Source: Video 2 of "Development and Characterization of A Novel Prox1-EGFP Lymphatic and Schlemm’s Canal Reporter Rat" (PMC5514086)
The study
The authors made a transgenic Sprague-Dawley rat carrying a mouse Prox1-EGFP BAC, in which EGFP is driven by the Prox1 promoter, and examined its use for imaging lymphatic vessels and testing how they function.

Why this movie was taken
It is part of the valve function tests. A mesenteric collecting lymphatic was dissected from a Prox1-EGFP rat, cannulated at both ends on micropipettes and kept at 37 °C in calcium-free Krebs buffer to block spontaneous contractions. Green is EGFP in the lymphatic endothelial cells of the vessel wall and the valve leaflets (spinning-disk confocal, 488 nm excitation). In this test the output pressure is raised slowly while the input pressure is held constant; the test starts from a higher baseline pressure than in a companion movie. Single panel; no clock, scale bar or pressure trace is visible in the frames checked. The methods give acquisition at 30 fps; playback speed is not stated. The match to this test rests on the file order and the supplement's caption.

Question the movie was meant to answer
How do the valve leaflets and the vessel wall behave during the output pressure ramp at this baseline pressure?

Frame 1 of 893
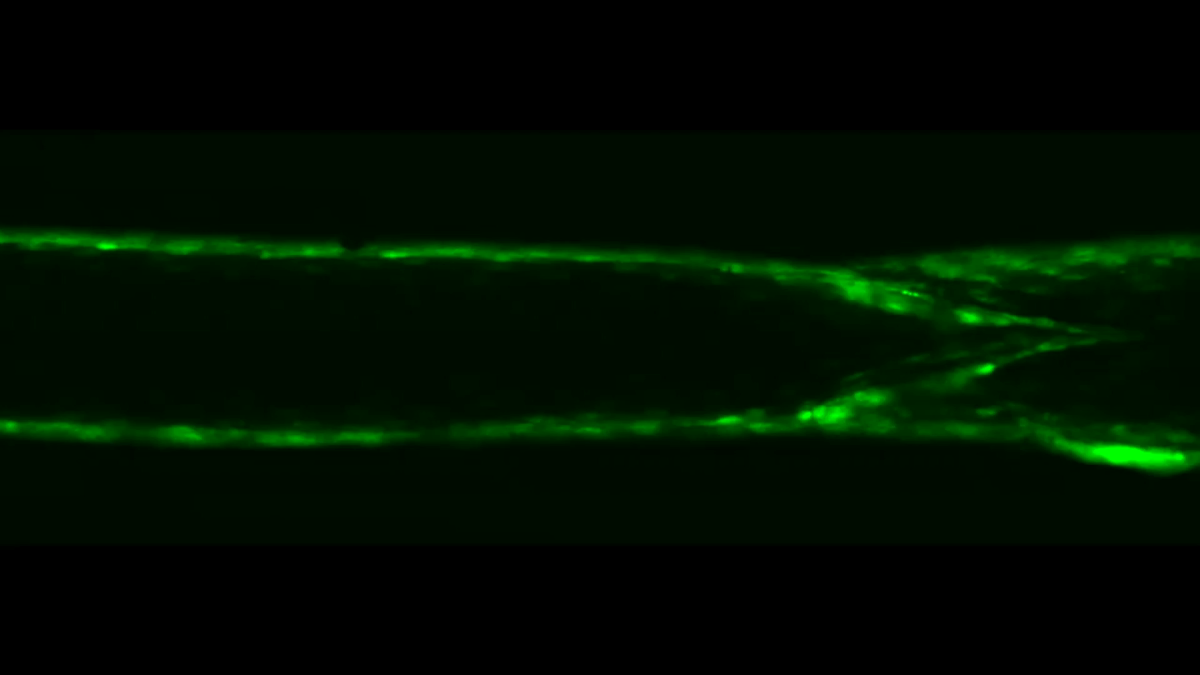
This is a collecting lymphatic whose endothelium reports Prox1 promoter activity through EGFP: one optical section cuts the tube lengthwise, so the lining cells appear as two walls around an unlabelled lumen. Inside, endothelial cells form a bicuspid valve, with two thin leaflets anchored to opposite walls and converging toward the outlet. The brightest cells cluster at the leaflet bases and in patches along the leaflets and sinus wall, consistent with the high Prox1 known in valve endothelium, though cell overlap in the section also adds signal.

In the body, muscle contraction and outside compression push lymph through, and the leaflets close when downstream pressure exceeds upstream pressure. Calcium-free buffer should silence the muscle here, leaving movement passive: pressure acting on compliant leaflets and an elastic wall. As output pressure rises, the test asks how large an adverse difference shuts the valve from this baseline. Other lymphatic valves need a 10- to 20-fold larger difference as the vessel distends (PMC12658363), probably because distension tenses the leaflets. What looks like the same segment is about 14% narrower here than in the paper's other closure movie, so this may be the lower-pressure test of the pair, against the file order.

At the start, the leaflets form a tapering funnel whose tips nearly meet in this plane, while the sinus walls flare around them. The opening is narrow or already sealed; a single section cannot tell which, as the gap may lie outside it.

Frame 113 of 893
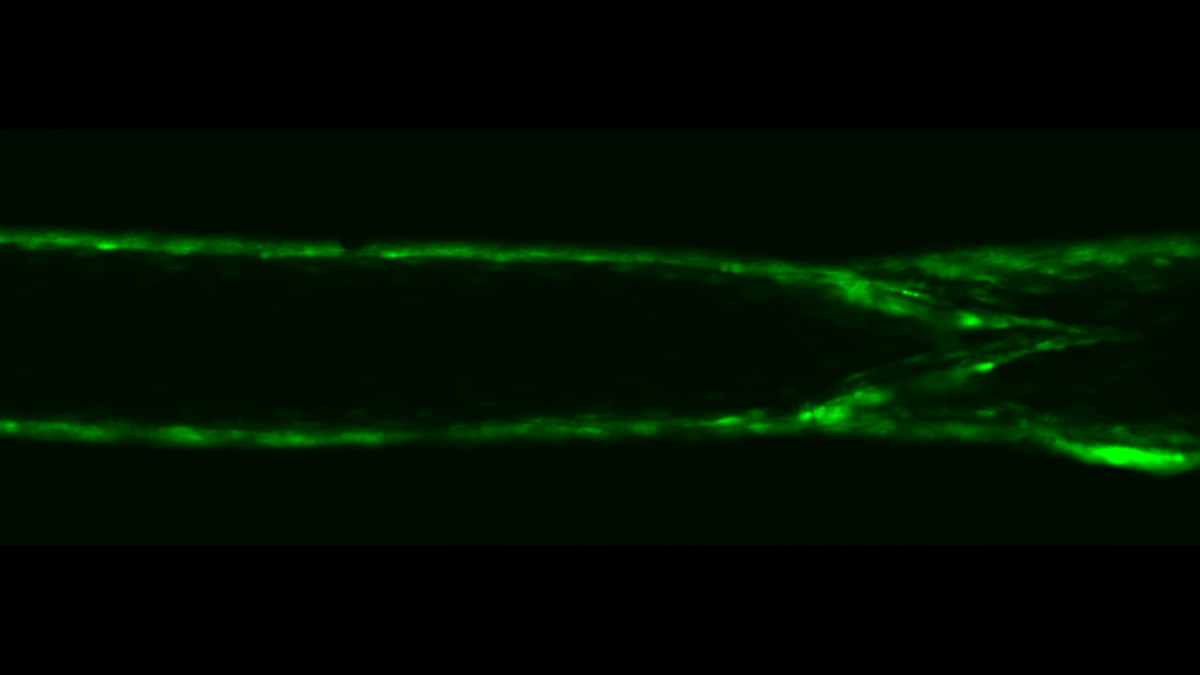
The valve rests unchanged for about two thirds of this interval, then both leaflets begin to move slowly inward and the sinus begins to widen with them. From about frame 80, the bright endothelial cells partway along each leaflet creep toward the midline and lose about a tenth of their separation by the end, while the leaflet bases stay put. The two sinus walls ease outward at the same time, by less than one percent of the sinus width. The leaflets and the walls each move in opposite directions, so drift of the whole vessel is unlikely.

The probable cause is rising outlet pressure reaching the sinus, where it presses on the downstream faces of the leaflets and stretches the elastic wall. The thin free middle portions of the leaflets move several times farther than the wall, as expected if they are more compliant, and the anchored bases hold. No pressure trace is visible, so the threshold cannot be read here, and sealing is unproven.

The upstream wall also widens, but only by about a quarter of a percent, as it would if some pressure still passes back through an open valve. No contraction is visible, as expected in calcium-free buffer.

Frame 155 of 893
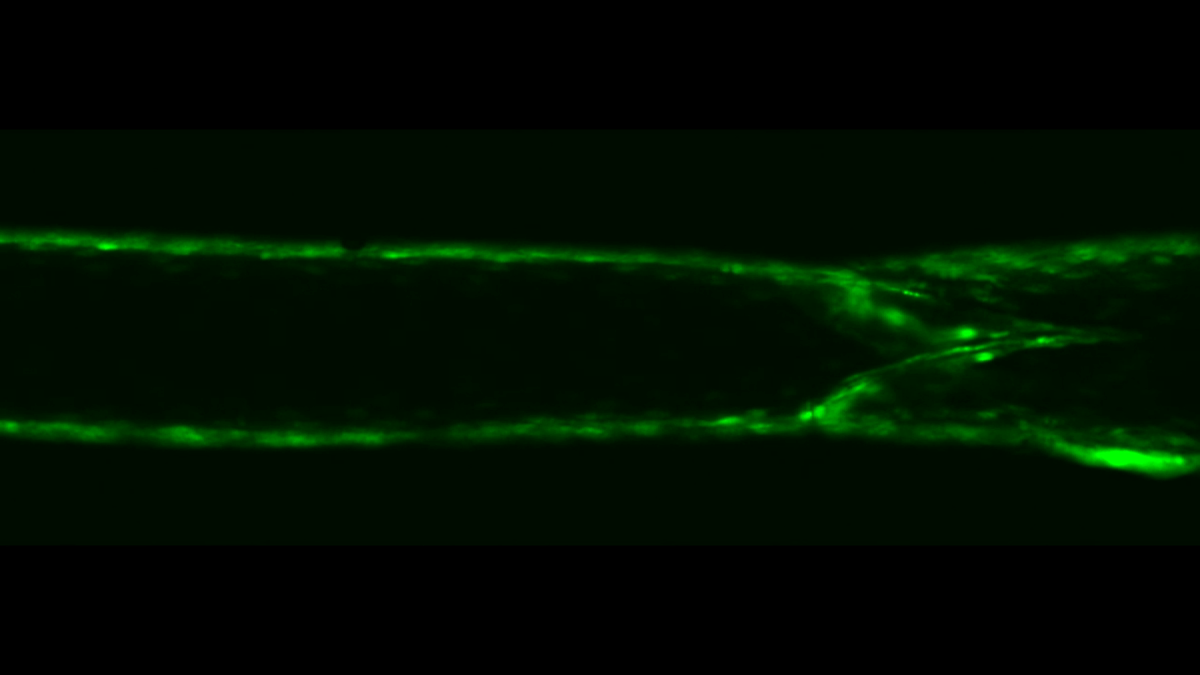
The valve is now closing while the load on the outlet side grows: the inward shift continues and speeds up, and the sinus widens with it. The bright endothelial cells midway along the two leaflets approach each other slowly at first, then quickly over the last quarter of the interval, roughly halving their separation. The tips barely move, so apposition spreads backward from them toward the bases. The leaflet beside the bright sinus patch changes from loose, overlapping strands to one smooth line bowed toward the inlet, as expected if pressure on its sinus face is loading it as a membrane.

The acceleration probably reflects feedback. As the gap narrows, its resistance rises, more of the pressure difference falls across the leaflets, and they are pushed together harder. A slow ramp can therefore give a relatively abrupt closure, although a leaflet bending instability could look similar.

The sinus is now about two percent wider than at rest, and its widening also quickens as the leaflets come together. The upstream wall, which had been widening very slightly with the sinus, turns back toward its starting width in the same fast phase. That parting of the two sides suggests the narrowing valve has begun to shield the inlet from outlet pressure. The motion looks passive, without contraction. A complete seal remains unproven.

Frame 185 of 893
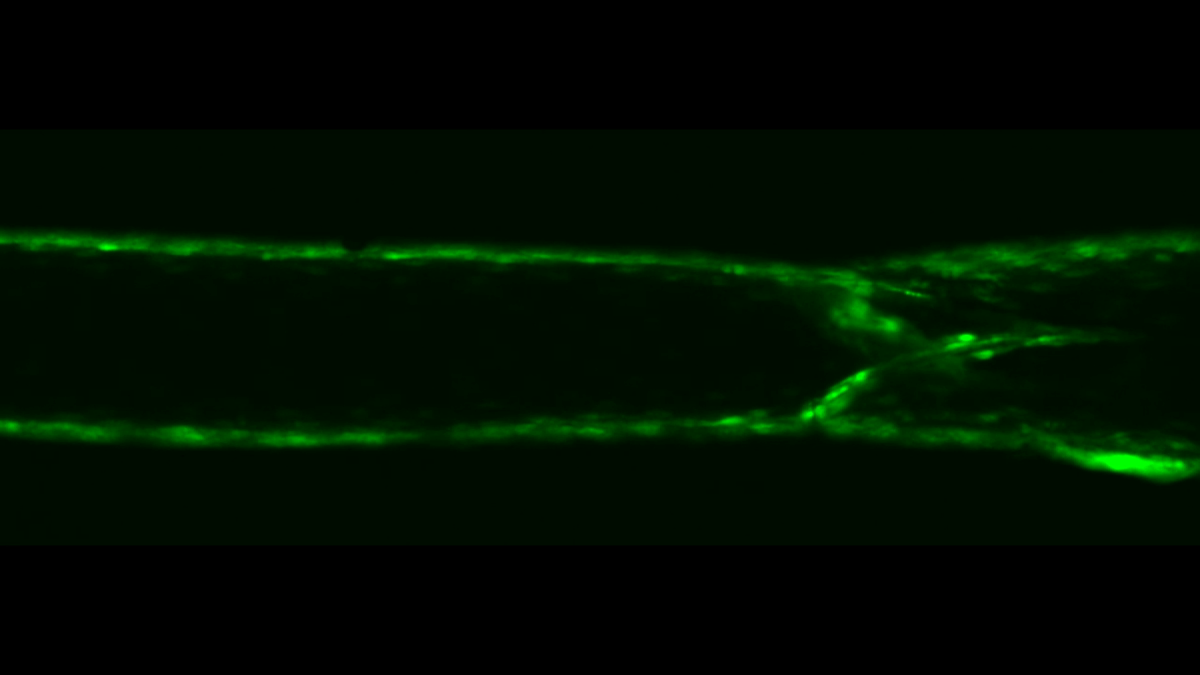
The valve completes the rapid part of closure and settles into a closed shape, while the sinus keeps widening under load. The bright endothelial cells midway along the two leaflets approach each other further, mostly in the first third of the interval, then hold a nearly fixed spacing. They probably stop because the opposing leaflets now support each other, and the remaining gap may simply be the cells' own thickness plus leaflet.

Nearer the bases, the leaflets are still yielding. Both bellies bulge inward and toward the inlet, most quickly early on, and the sinus-side strands of the leaflet beside the bright wall patch gather into a compact, brighter band. Apposition thus extends further toward the bases, giving the funnel a blunter upstream face. This fits outlet pressure exceeding inlet pressure and stretching the leaflets against their anchored edges. The belly's brightening probably reflects cells moving into the section, since such rapid change cannot be new Prox1 promoter activity.

Both sinus walls move steadily outward, taking the sinus from about two to five percent above its resting width, while the upstream tube narrows by less than half a percent. Distension of the outlet side alone is good evidence that the shut leaflets now separate two pressures. A small leak is still possible.

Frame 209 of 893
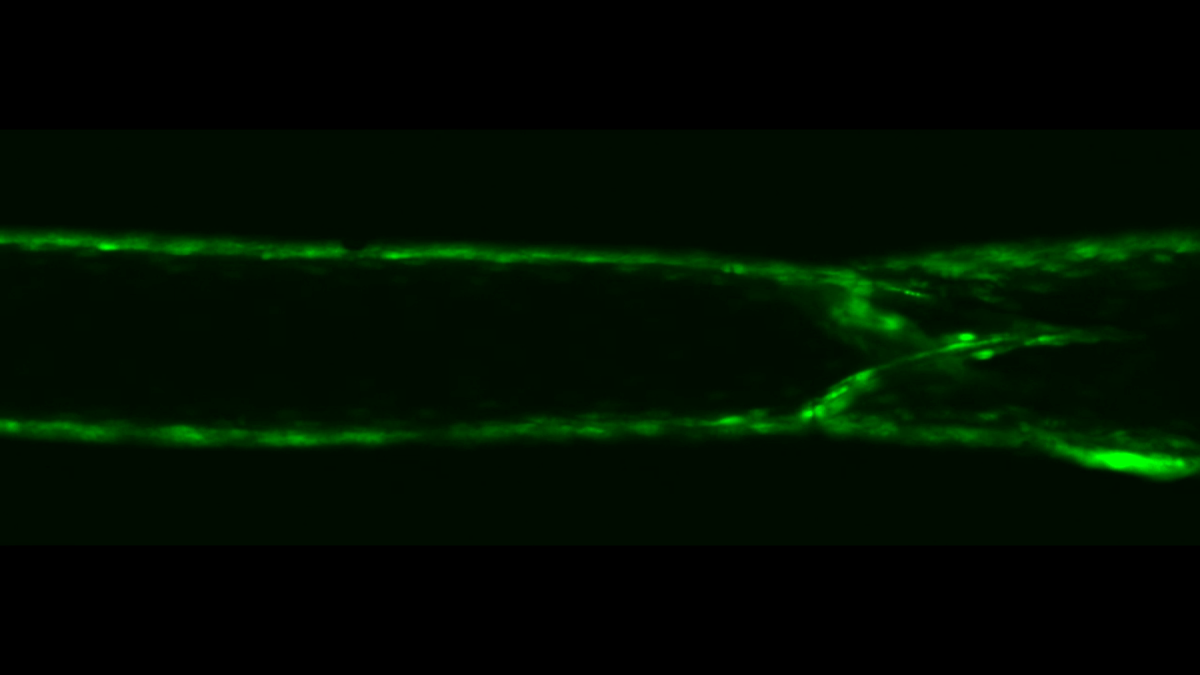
The closed valve holds while the load on its outlet side peaks and then starts to fall. The sinus keeps widening until about frame 201, when it is some six percent wider than at rest, then both its walls turn inward and give back about a third of that stretch within a few frames. The upstream wall keeps its diameter throughout, so the change is on the outlet side. Outlet pressure has probably stopped rising and begun to drop.

The leaflets scarcely register the peak. The paired bright endothelial cells midway along them keep their spacing, the tips keep their place, and the bellies bulge hardly any further. Tension in the anchored membranes, plus support from each other, therefore seems to carry the growing pressure difference with little extra stretch, even as the wall around them yields.

As the sinus recoils, the leaflet beside the bright sinus patch changes slightly: its signal becomes a more continuous line from belly toward tips, the belly opposite eases back, and the cells part by a fraction. This fits early unloading. The leaflets stay together, as they should until the pressure difference across them nearly vanishes, and there is no sign of contraction or reopening yet.

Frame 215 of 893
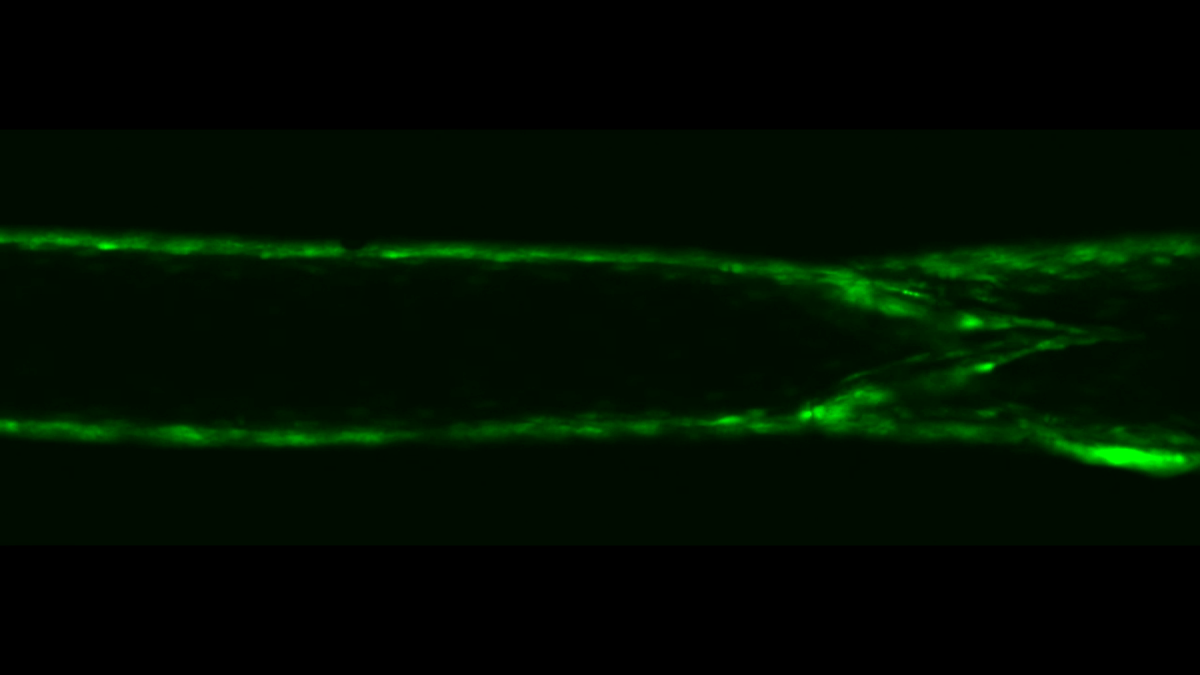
The valve is reopening. The bright endothelial cells midway along the two leaflets barely part at first, then spring away from each other, more than doubling their separation within a few frames, about five times faster than they closed. Nearer the bases, the bulging bellies flatten back toward the walls, and the taut line of the leaflet beside the bright sinus patch loosens into separate strands. The tips stay close, so the original tapering funnel returns.

The likely cause is a rapid fall in outlet pressure, perhaps the experimenter ending the ramp, which lets the stretched leaflets recoil and inlet pressure push them apart. The sinus records that fall: both its walls move inward through the whole interval, from about four percent to about one percent above resting width, whereas the same stretch had built up over more than a hundred frames. The upstream tube barely changes, as expected if only the outlet side has lost pressure.

The leaflets let go only when most of the sinus stretch is gone, which fits apposed membranes held together until little pressure difference remains. With no pressure trace, this remains inference; the smooth, reversible motion shows no sign that the leaflets had stuck together.

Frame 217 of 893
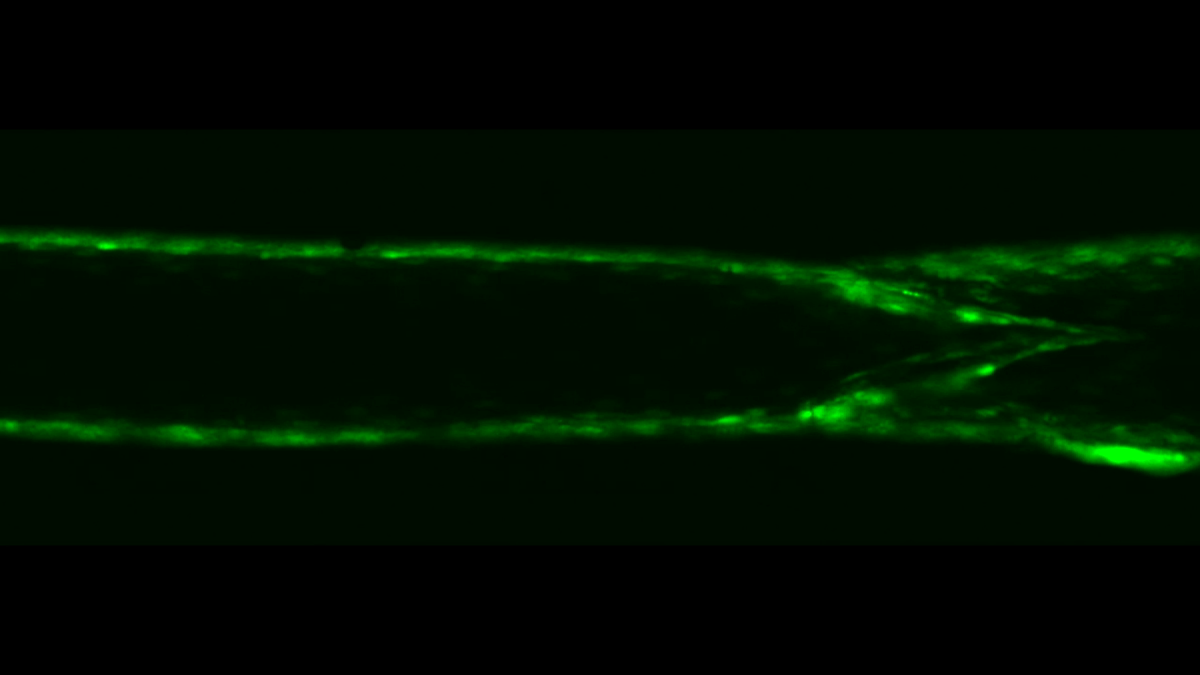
The valve goes on reopening, but the recoil is already slowing. The bright endothelial cells midway along the two leaflets move further apart, by about a quarter of their previous spacing, and end very slightly wider than before the ramp. The leaflet opposite the bright sinus patch travels nearly twice as far and straightens toward its tip, while its partner moves less. Unequal slack or attachment could explain the difference, as could the angle at which the section cuts each leaflet.

This slowing is what a thin elastic membrane moving through fluid would do as it nears its unloaded shape: stored tension runs down while viscous drag resists the remaining motion. The sinus walls are still moving inward and have nearly returned to their resting width, so outlet pressure is probably still falling, and any forward pressure difference would add to the push.

The tips and bases stay almost fixed, so the opening occurs mainly in the leaflets' middle portions. Whether lymph can now pass between the tips is unresolved in this plane. The upstream wall shows no clear movement.

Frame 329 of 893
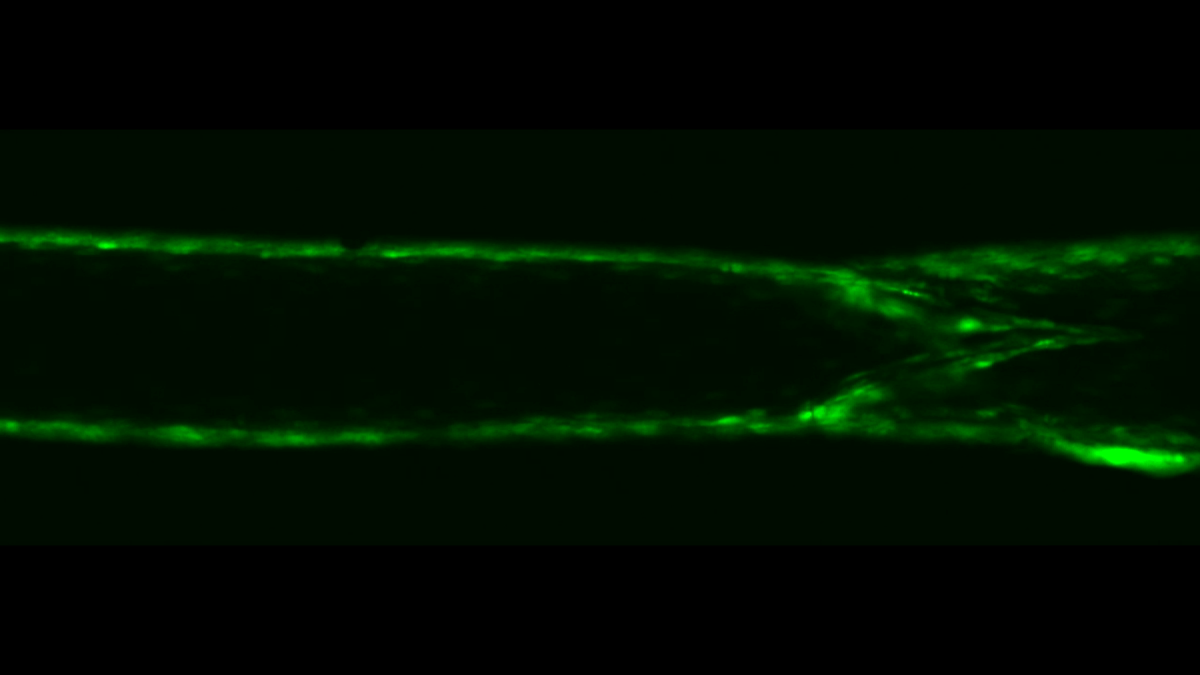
The valve overshoots, settles, and then begins a second closure. The leaflets first swing past their resting position, their bright midway endothelial cells parting about a tenth wider than before the first ramp. They then close back to slightly narrower than rest, about 20 frames after this interval began, and return to the resting spacing by its first third. The sinus wall moves in step: it narrows to just under its resting width at the overshoot and re-widens slightly at the dip. Outlet pressure therefore probably undershot when released and rebounded, rather than the leaflets ringing by themselves.

After a short rest, the cells drift toward each other and speed up at the end, losing roughly a quarter of their resting separation. Both leaflets move inward while the tips and anchored bases barely shift, and the bellies begin to bulge toward the lumen, repeating the sequence of the first closure. Both sinus walls ease outward again, by about one percent, starting together with the leaflets.

Outlet pressure is probably rising again in a repeat ramp and loading the leaflets' sinus faces. The repeat suggests that the first stretch and recoil left the leaflets compliant and undamaged, though comparing closing thresholds would require the pressure trace. Nothing suggests muscle contraction, and the leaflets have not yet reached their earlier closed shape.

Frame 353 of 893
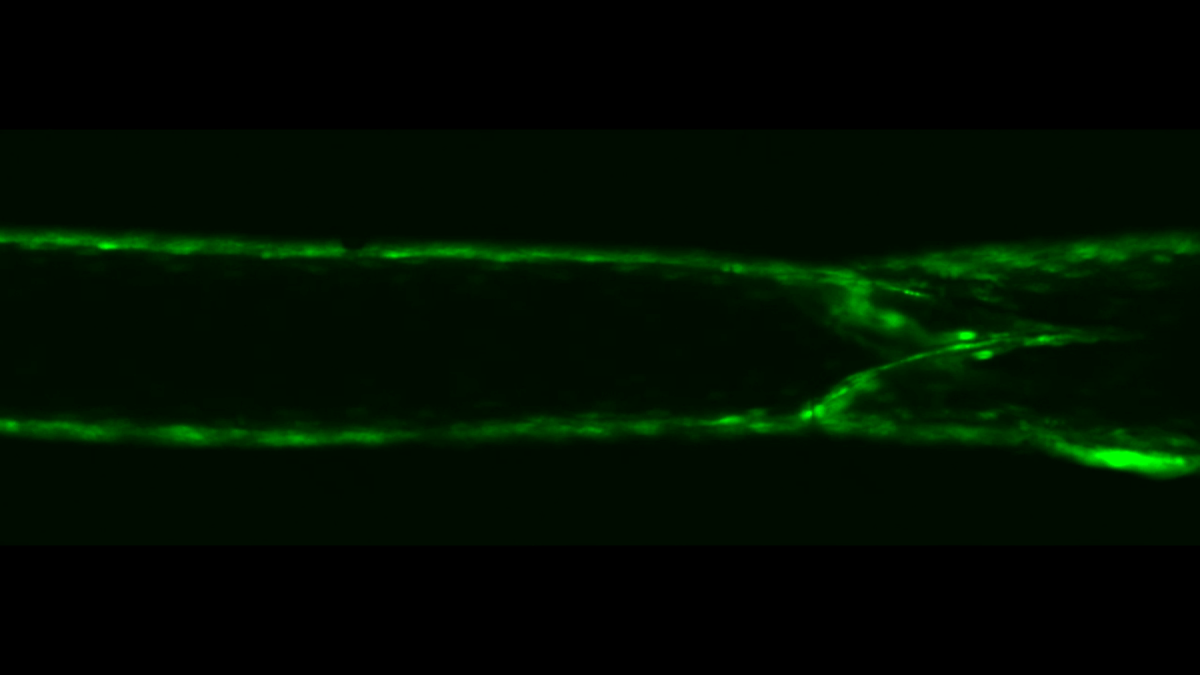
The valve completes most of its second closure, following the same order as the first. The bright endothelial cells midway along the leaflets approach from both sides almost equally, fastest in the middle of the interval, and end at about half their starting separation, slowing as the leaflets meet. As that slows, the bellies keep bulging toward the inlet, so contact again spreads from the tips toward the bases. The leaflet beside the bright sinus patch draws its loose strands into one taut, curved line, as expected if outlet pressure is loading its sinus face.

That line now passes between the paired bright cells, leaving each on its sinus side. This supports the earlier idea that their remaining spacing is mostly leaflet thickness; they may belong to the sinus-facing endothelial layer, since lymphatic leaflets generally consist of endothelial cells bound to a central matrix core (PMC9299638).

Both sinus walls move outward throughout, to about three percent above resting width, while the upstream tube gives back its slight earlier widening as the leaflets meet. That again suggests the valve starts to separate the two sides as it closes. The bases hold and nothing contracts, so the repeat looks passive. A complete seal and the closing pressure remain unknown.

